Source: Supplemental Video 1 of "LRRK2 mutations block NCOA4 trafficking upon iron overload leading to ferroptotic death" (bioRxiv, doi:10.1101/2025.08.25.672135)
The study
The authors compare wild-type RAW264.7 mouse macrophages with a line carrying the Parkinson's-linked LRRK2 G2019S mutation, and test how the cells handle iron, including the fate of NCOA4, the adaptor protein for ferritin autophagy.

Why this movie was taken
It is the wild-type member of a pair; the other movie shows G2019S cells. The cells stably express mCherry-tagged NCOA4 (apparently shown in magenta) and were given 100 µM ferrous ammonium sulfate (FAS, an iron source) for 48 hours. LysoTracker Green (green) labels acidic late endosomes and lysosomes. Live spinning-disk confocal imaging, 100x objective; one small merged panel, apparently a cropped region of a cell. The printed clock runs from 00:00 to 02:40, presumably min:s, over 161 frames, so about 1 s per frame; the paper states one frame every 2 s for 5 min, so the true interval is unsure. A scale bar is drawn without a value; the matching figure insets use 1 µm.

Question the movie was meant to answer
Where is NCOA4 relative to lysosomes in iron-loaded wild-type cells, and does this change over time?

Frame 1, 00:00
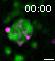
NCOA4 links the macrophage's iron store to its lysosomes. It binds ferritin, the protein cage that holds iron, and carries it into acidic compartments, where ferritin is broken down and the iron released. In other cells, high iron either promotes NCOA4 degradation through HERC2 or gathers it into condensates, which stay apart from ferritin at first and carry it to lysosomes when loading is prolonged (PMC10196804). After 48 hours of FAS, the question here is whether wild-type cells leave NCOA4 outside lysosomes, hold it at their surface or take it inside, a baseline for the LRRK2 G2019S cells.

At this moment NCOA4 is concentrated mainly at the edge of a large acidic compartment: two compact, bright mCherry-NCOA4 puncta sit against its border, and a dimmer patch at a third place partly overlaps LysoTracker. If the bar is 1 µm, the compartment is about 2.5 µm across and the puncta about half a micrometre. Its uneven LysoTracker signal fits either one enlarged lysosome or several packed together. Weak mixed signal within it could be NCOA4 already delivered, since mCherry tolerates acid, or material above or below the focal plane. Smaller acidic vesicles nearby carry no bright puncta. The puncta are probably condensates or autophagic cargo; one frame cannot distinguish docking from chance contact.

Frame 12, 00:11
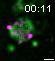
Wild-type NCOA4 stays at the surface of the acidic compartment rather than passing into it. Both bright puncta remain against its border for these 11 s and shift the same way by about a quarter of a micrometre (if the bar is 1 µm), keeping their spacing of just over 2 µm. Some neighbouring vesicles shift similarly, so part of this is whole-cell or stage drift. The steady spacing favours puncta held on the membrane, perhaps by autophagy machinery or condensate wetting, although crowded cytoplasm could also confine them this briefly. The dimmer third patch also persists at the edge.

Neither punctum shrinks steadily or enters the interior, so there is no visible uptake. The weak mixed signal inside rearranges from frame to frame, too inconsistently to follow as cargo, which weakens my earlier suggestion of delivered NCOA4. The compartment's LysoTracker signal is patchier and dimmer at the end, while a small neighbour is brighter. That could be focus or compression, so it does not establish loss of acidity.

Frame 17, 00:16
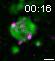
Wild-type NCOA4 stays at the acidic compartment, but its attachment looks mobile. One bright punctum travels about 0.6 µm along the rim in the first 3 s (if the bar is 1 µm), then comes back part of the way, about 0.3–0.4 µm, and rests against the border by 00:16. The other stays near its place at the opposite margin, so whole-cell drift cannot explain this; their spacing falls from about 2.2 to 2.0 µm, and I should withdraw the steady spacing as evidence for fixed attachment. A condensate or autophagosome sliding on a fluid membrane would fit, as would the compartment turning or changing shape beneath it.

The returning punctum now looks dimmer and overlaps LysoTracker on its inner side. This could be the start of closer contact or uptake, but tilt, focus or a delay between channels could produce it in a single frame. The faint patch persists at the border. The compartment's LysoTracker signal is again broad and bright, which argues that its earlier dimming was not lasting loss of acidity.

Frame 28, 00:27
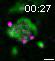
Wild-type NCOA4 remains outside the acidic compartment, and the possible uptake at 00:16 did not progress: within 2 s that punctum is compact and bright again beyond the LysoTracker border. It dims sharply at 00:25 but recovers by 00:27, so it probably left focus briefly rather than being degraded.

The compartment itself is changing shape. A lobe bulges out below this punctum, leaving it in or just outside a notch, while the opposite punctum shifts outward; their spacing grows from about 2.0 to 2.5 µm if the bar is 1 µm. This favours several packed lysosomes rearranging, or one deformable lysosome, and shows that the two puncta are not rigidly linked. Motor pulling or turning of the cluster could drive it.

The dim third patch fades around 00:22, then returns brighter at the edge, making it a third distinct punctum. Focus can explain this; the frames do not establish fusion with its neighbour.

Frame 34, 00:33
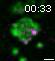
Wild-type NCOA4 stays mostly at the surface of the acidic compartment, but the punctum by the notch, the one that seemed close to uptake at 00:16, now disappears. Up to 00:31 the notch closes and this punctum comes against the border, overlapping LysoTracker more; by 00:32 only a faint patch remains. A second is too fast for degradation, and mCherry tolerates acid, so uptake alone should not erase it. It has probably passed above or below the focal plane, as at 00:25, but entry into the compartment out of focus remains possible; a return would settle it.

The opposite punctum stays bright and travels about half a micrometre along the rim (if the bar is 1 µm), while the third shifts slightly the same way around and fades. Neighbouring vesicles do not share this motion, so drift cannot explain it. The compartment is probably turning or reshaping with NCOA4 attached, though sliding along its membrane also fits.

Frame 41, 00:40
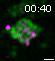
Wild-type NCOA4 is still not being taken up: a punctum returns where the notch punctum vanished, then ends clear of the acidic compartment. A faint spot persists at that border through 00:36, overlapping LysoTracker. By 00:38 a bright punctum sits just outside, and by 00:40 it is round, almost pure mCherry and separated by a narrow gap, with about 0.7 µm of net movement if the bar is 1 µm. It is probably the same punctum back in focus, which argues against the uptake I left open at 00:33, though a second one could have arrived. The gap suggests a weak or reversible contact, or a LysoTracker-poor part of the membrane between them.

The other two puncta flicker but stay at the margin, so release is not general. Small acidic neighbours fade as this punctum brightens, fitting a shift in focal plane. The compartment's LysoTracker also turns patchier, with a darker pocket, which could expose separate packed lysosomes but does not show lost acidity.

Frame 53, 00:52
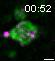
Wild-type NCOA4 stays outside the acidic compartment, and the punctum that stood clear at 00:40 remains beside it instead of drifting away. It hovers next to the same lobe until about 00:46, then moves roughly 0.6 µm along the margin within about a second (if the bar is 1 µm) and stays there, bright. The main body shifts much less, but the nearest LysoTracker-positive edge follows it, and the gap nearly closes by 00:50. That favours a flexible tether or weak reversible adhesion over free diffusion, which would probably have carried it off, although a crowded cytoplasm could also hold it.

The third punctum fades in and out while moving about 0.7 µm around the rim in the opposite sense. One rigid turn of the compartment cannot move both, so puncta sliding or packed lysosomes rearranging is more likely than the turning I suggested at 00:33. The opposite punctum flickers and overlaps LysoTracker more by 00:50–00:52. Similar overlap reversed earlier, so it is not yet uptake.

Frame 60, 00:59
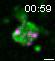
Wild-type NCOA4 now makes its closest approach to the acidic compartment: the punctum that had hovered outside is drawn in and lodges in a cleft of its margin. It closes the gap by about 00:53, then travels inward step by step, about 1.1 µm in 7 s if the bar is 1 µm. The nearest lobe retreats much less and the opposite punctum hardly moves, so drift cannot explain this. A shortening tether, growing membrane adhesion or slow motor pulling could.

From 00:57 its inner side overlaps LysoTracker, and by 00:59 an acidic lobe extends past it on one side. That could be early engulfment, but its outer side still faces cytoplasm and it stays compact and bright, so it may only be wedged between packed lysosomes.

The opposite punctum's overlap at 00:52 reversed by 00:54, so that was not uptake. A small acidic vesicle brightens nearby almost in place from 00:56, more likely entering focus than newly acidifying.

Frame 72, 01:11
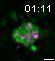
Wild-type NCOA4 now makes its closest approach to uptake so far: the punctum drawn into the cleft by 00:59 stops standing out as pure mCherry and mixes with LysoTracker just inside the acidic outline. It fades at 01:01 and 01:03, and at 01:04 and 01:06 it is a mixed spot about 0.4 µm inside the edge (if the bar is 1 µm). It is lost at 01:07, back as a mixed spot near the margin at 01:08–01:09, and has no compact signal by 01:10–01:11, when diffuse mixed mCherry appears in the interior. No continuous path joins them. In HeLa cells, endosomes take up NCOA4 condensates directly by microautophagy (PMC9452830), and that start would look like this; stacking in depth with brief loss of focus would too, and its return within seconds argues against breakdown.

The opposite punctum, which never moved inward, stays within about 0.3 µm of its place. It looks double at 01:01, dims at 01:03 and stretches along the margin at 01:05, but is compact and bright again from 01:07, so stable adhesion fits and splitting is not established.

A small acidic vesicle moves about half a micrometre to the compartment by 01:05–01:07 and stays close. It remains distinct, so this may be docking, but not fusion.

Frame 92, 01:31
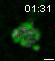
Wild-type NCOA4 stays closely engaged with acidic lobes on both sides of the compartment, but the frames do not show it being degraded. The punctum that held its place through 01:11 gains a LysoTracker-positive lobe along its outer side from about 01:15, and at 01:21 bright, elongated mCherry sits between that lobe and the main body. Wedging between packed lysosomes fits; engulfment would look similar in one optical plane. It is gone by 01:23, and diffuse mCherry returns just inside the lobe at 01:28–01:30, then fades by 01:31. Such quick reversals point to focal shifts, although spreading inside an acidic compartment remains possible.

The punctum drawn in by 00:59 gives only brief mixed flashes inside its own margin, at 01:15–01:16, 01:20 and 01:24. From 01:27 a compact punctum brightens at that margin, stands at the outer border at 01:28–01:29, turns mixed against the border at 01:30 and is gone at 01:31. If it is the same punctum, the earlier overlap was not completed uptake; another entering focus is possible.

The small acidic vesicle touches the compartment by 01:18 and seems to merge at 01:21, yet a distinct one lies beside it at 01:31. If it is the same vesicle, the contact was reversible rather than full fusion. LysoTracker persists throughout, so general loss of acidity is unlikely.

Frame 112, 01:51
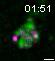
Wild-type NCOA4 passes through positions deep in the acidic outline and ends the interval as compact puncta at its margin, so its disappearance around 01:31 was probably loss of focus, not breakdown. At 01:33 a bright, mCherry-rich punctum lies about 0.6 µm inside the outline (if the bar is 1 µm) and is lost again at 01:34. At 01:39–01:42 one sits within the acidic lobe on the same flank, but from 01:43 its outer side is exposed, and by 01:47 it is outside the margin. If it is one punctum, apparent enclosure in this plane reversed. A second shows at the opposite margin by 01:48. Their roughly 2 µm spacing is close to the original pair's, although newly arrived puncta could do the same.

Diffuse mCherry flares in the interior at 01:37, while LysoTracker at the compartment's centre is down to about a third of its starting level. LysoTracker recovers by the end, so a focal plane through a different part is likelier than lost acidity, and the mCherry cannot be read as delivery.

The small acidic vesicle, or one like it, travels about 0.7 µm to the compartment by 01:38, then edges along its margin. The second NCOA4 punctum appears close to it and overlaps LysoTracker by 01:51, perhaps an early contact with this vesicle. Stacking in depth would look similar. Separate acidic lobes now stand out, favouring a cluster of lysosomes, though one lobed compartment is not excluded.

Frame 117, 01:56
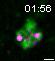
Wild-type NCOA4 is again mainly two bright puncta at the margin of the acidic cluster, and neither is taken up. The contact at 01:51 does not progress: that punctum regains strong mCherry by 01:54, and by 01:56 it sits between the cluster's main body and a LysoTracker-positive rim on its outer side. Wedging between the cluster and an adjoining lysosome fits this, though early engulfment would look similar.

The opposite punctum moves about 0.4 µm inward, mostly after 01:53 (if the bar is 1 µm), and settles in a notch beside the lower acidic lobe. That lobe shifts nearly as far while the upper lobe hardly moves, so the punctum is probably carried by adhesion to its lysosome as the cluster rearranges. In the last second both puncta and the lower lobe shift together, so part is shared movement.

Both puncta brighten within seconds, which suggests better focus rather than new NCOA4 recruitment and supports loss of focus as the cause of the earlier fading.

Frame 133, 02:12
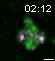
Wild-type NCOA4 now reaches its deepest clear position within the acidic body. From 01:57 to 02:05 LysoTracker surrounds both puncta almost completely in this plane, and they lie only about 1.5 µm apart (if the bar is 1 µm) in a compartment still about 2.6 µm wide. The punctum beside the lower lobe moves most, from the margin to about 0.6 µm inside the outline, and both stay compact and bright. Lodging between packed lysosomes fits, and so does enclosure in a membrane pocket or vesicle within one enlarged lysosome, as when endosomes take up NCOA4 condensates by microautophagy in HeLa cells (PMC9452830). Stacking in depth is also possible.

The position is not fixed. Between 02:04 and 02:07 the same punctum moves about 0.5 µm back to the outer margin while its partner hardly moves, so drift cannot explain it; by 02:12 a faint acidic rim covers its outer side again. Flexible adhesion would allow this, as would movement within a deformable compartment, so completed uptake is not shown.

The partner drifts outward and overlaps LysoTracker more from 02:07 to 02:12, but stays bright, so degradation is not shown. The upper acidic lobe lengthens from 02:04 and looks subdivided by 02:12, fitting packed lysosomes rearranging, although fission or tubulation cannot be excluded.

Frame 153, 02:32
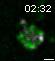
Wild-type NCOA4 still sits in puncta at the acidic cluster, but by 02:32 one overlaps LysoTracker almost completely while the other is lost. The partner punctum hardly changes position while its overlap comes and goes: it dims at 02:19, is mixed at 02:21, clearly mCherry-rich at 02:24–02:25, strongly mixed at 02:29, mCherry-rich again at 02:30 and mixed at 02:32. Switching this fast fits an acidic vesicle stacked above or below, or a delay between channels, better than progressive entry into a lysosome.

The punctum by the lower lobe keeps a faint acidic rim on its outer side for about 10 s, to 02:22, without dimming, then lies nearer the margin. It stays bright through 02:27, looks mixed at 02:28, and at 02:29 only a thin mCherry streak remains about 0.4–0.5 µm along the margin (if the bar is 1 µm); then it is gone. Leaving focus is likelier than breakdown in seconds. A mixed spot beyond the cluster at 02:32 lies over 1 µm away, too far to identify securely as this punctum.

The upper lobe rounds into a ring-like acidic vesicle by 02:19, which favours a separate lysosome over the tubule I considered. It leaves this plane or retracts by 02:25; its fate is unclear.

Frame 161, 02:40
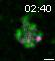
Wild-type NCOA4 ends the movie at the edge of the acidic cluster, and the near-complete overlap at 02:32 reverses. The partner punctum alternates between mCherry-rich and mixed signal, then at 02:40 is compact and mCherry-rich below an acidic lobe, about 0.3 µm inward (if the bar is 1 µm). Stacking with a lysosome or channel delay now fits better than completed uptake.

A second punctum appears at the opposite margin at 02:35, probably the lost one. Its signal lies further inside and is diffuse at 02:39, then is lost at 02:40; entry remains possible, but focus loss is likelier.

The distant mixed spot at 02:32 was probably an acidic vesicle, since LysoTracker dominates there from 02:33. By 02:39–02:40 it is continuous with the cluster: docking or tethering, with fusion unproven.

Over the printed 160 s, NCOA4 goes from outside the acidic margin in the first minute to positions surrounded by LysoTracker around 02:00, and these remain reversible. That is compatible with early microautophagy, but neither a closed membrane nor breakdown is shown. Slower turnover could still occur, and the LRRK2 effect requires the G2019S movie.

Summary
NCOA4 carries ferritin to lysosomes, where the cage is broken down and its iron released. In this iron-loaded wild-type macrophage, NCOA4 sits in two or three compact puncta at an acidic compartment about 2.5 µm across (if the bar is 1 µm), either one lobed, enlarged lysosome or a packed cluster. At 00:00 two bright puncta touch opposite sides. One clears the border at 00:40, then moves about 1.1 µm inward by 00:59. From 01:01 this punctum mixes with LysoTracker inside the edge and is intermittently lost, while the opposite one holds its place and is flanked by an acidic lobe from about 01:15. Puncta are lost or diffuse around 01:23–01:38, with brief returns outside the border (01:28–01:29) and inside it (01:33). At 01:57–02:05 two bright puncta are almost surrounded by LysoTracker; one returns to the margin by 02:07 and regains a faint acidic rim by 02:12. Overlap of the other flickers at 02:29–02:32 and reverses by 02:40. NCOA4 therefore engages the compartment more deeply with time, but reversibly; completed delivery and breakdown are not shown.

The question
The movie answers this partly. NCOA4 begins mostly beside or against the acidic compartment. LysoTracker surrounds about 40% of the first punctum at 00:00–00:14, under 30% when it stands off at 00:37–00:52, over 90% at 01:57–02:05, about 60% at 02:06–02:11 and 85% at 02:12–02:22. Spacing between the two main puncta falls from about 2.2 µm to 1.5 µm by 02:00 while the compartment keeps its size, which independently supports a shift inward. This could be lodging between lysosomes or early microautophagy, which takes NCOA4 condensates into endosomes in HeLa cells (PMC9452830). One focal plane cannot separate these from stacking in depth, and puncta cannot be followed through every gap, so identities after 01:31 are inferred. The paired G2019S movie shows larger puncta (typically about 0.8 versus 0.5 µm) among small acidic vesicles, without a comparable large compartment in the sampled frames; one cropped region each cannot establish the LRRK2 effect.

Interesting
1. NCOA4 puncta move along, away from and into the acidic outline yet stay close (00:40–00:59, 01:57–02:12). This could mean a flexible tether, condensate wetting or reversible invagination of the lysosomal membrane. Confidence is moderate for persistent contact and deeper engagement, low for mechanism. Fast volumetric imaging with a lysosomal membrane marker, or depletion of TAX1BP1 or ESCRT factors, would test it.

2. LysoTracker at the compartment's centre falls to about a third of its starting level at 01:37, when diffuse mCherry flares there, and recovers by 01:50. The focal plane may have crossed a gap between lysosomes, or an NCOA4-containing pocket. Confidence is moderate for a focal shift, since the whole compartment also dims, and low for a pocket. LAMP1 labelling in 3D or correlative electron microscopy would separate these.

3. Small acidic vesicles approach the compartment (01:05–01:21, 01:38, 02:33–02:40), and one contact appears to reverse. This could be docking or brief content exchange. Confidence is low, because identities are lost between frames. Photoactivatable lysosomal membrane and content markers would distinguish contact from fusion.

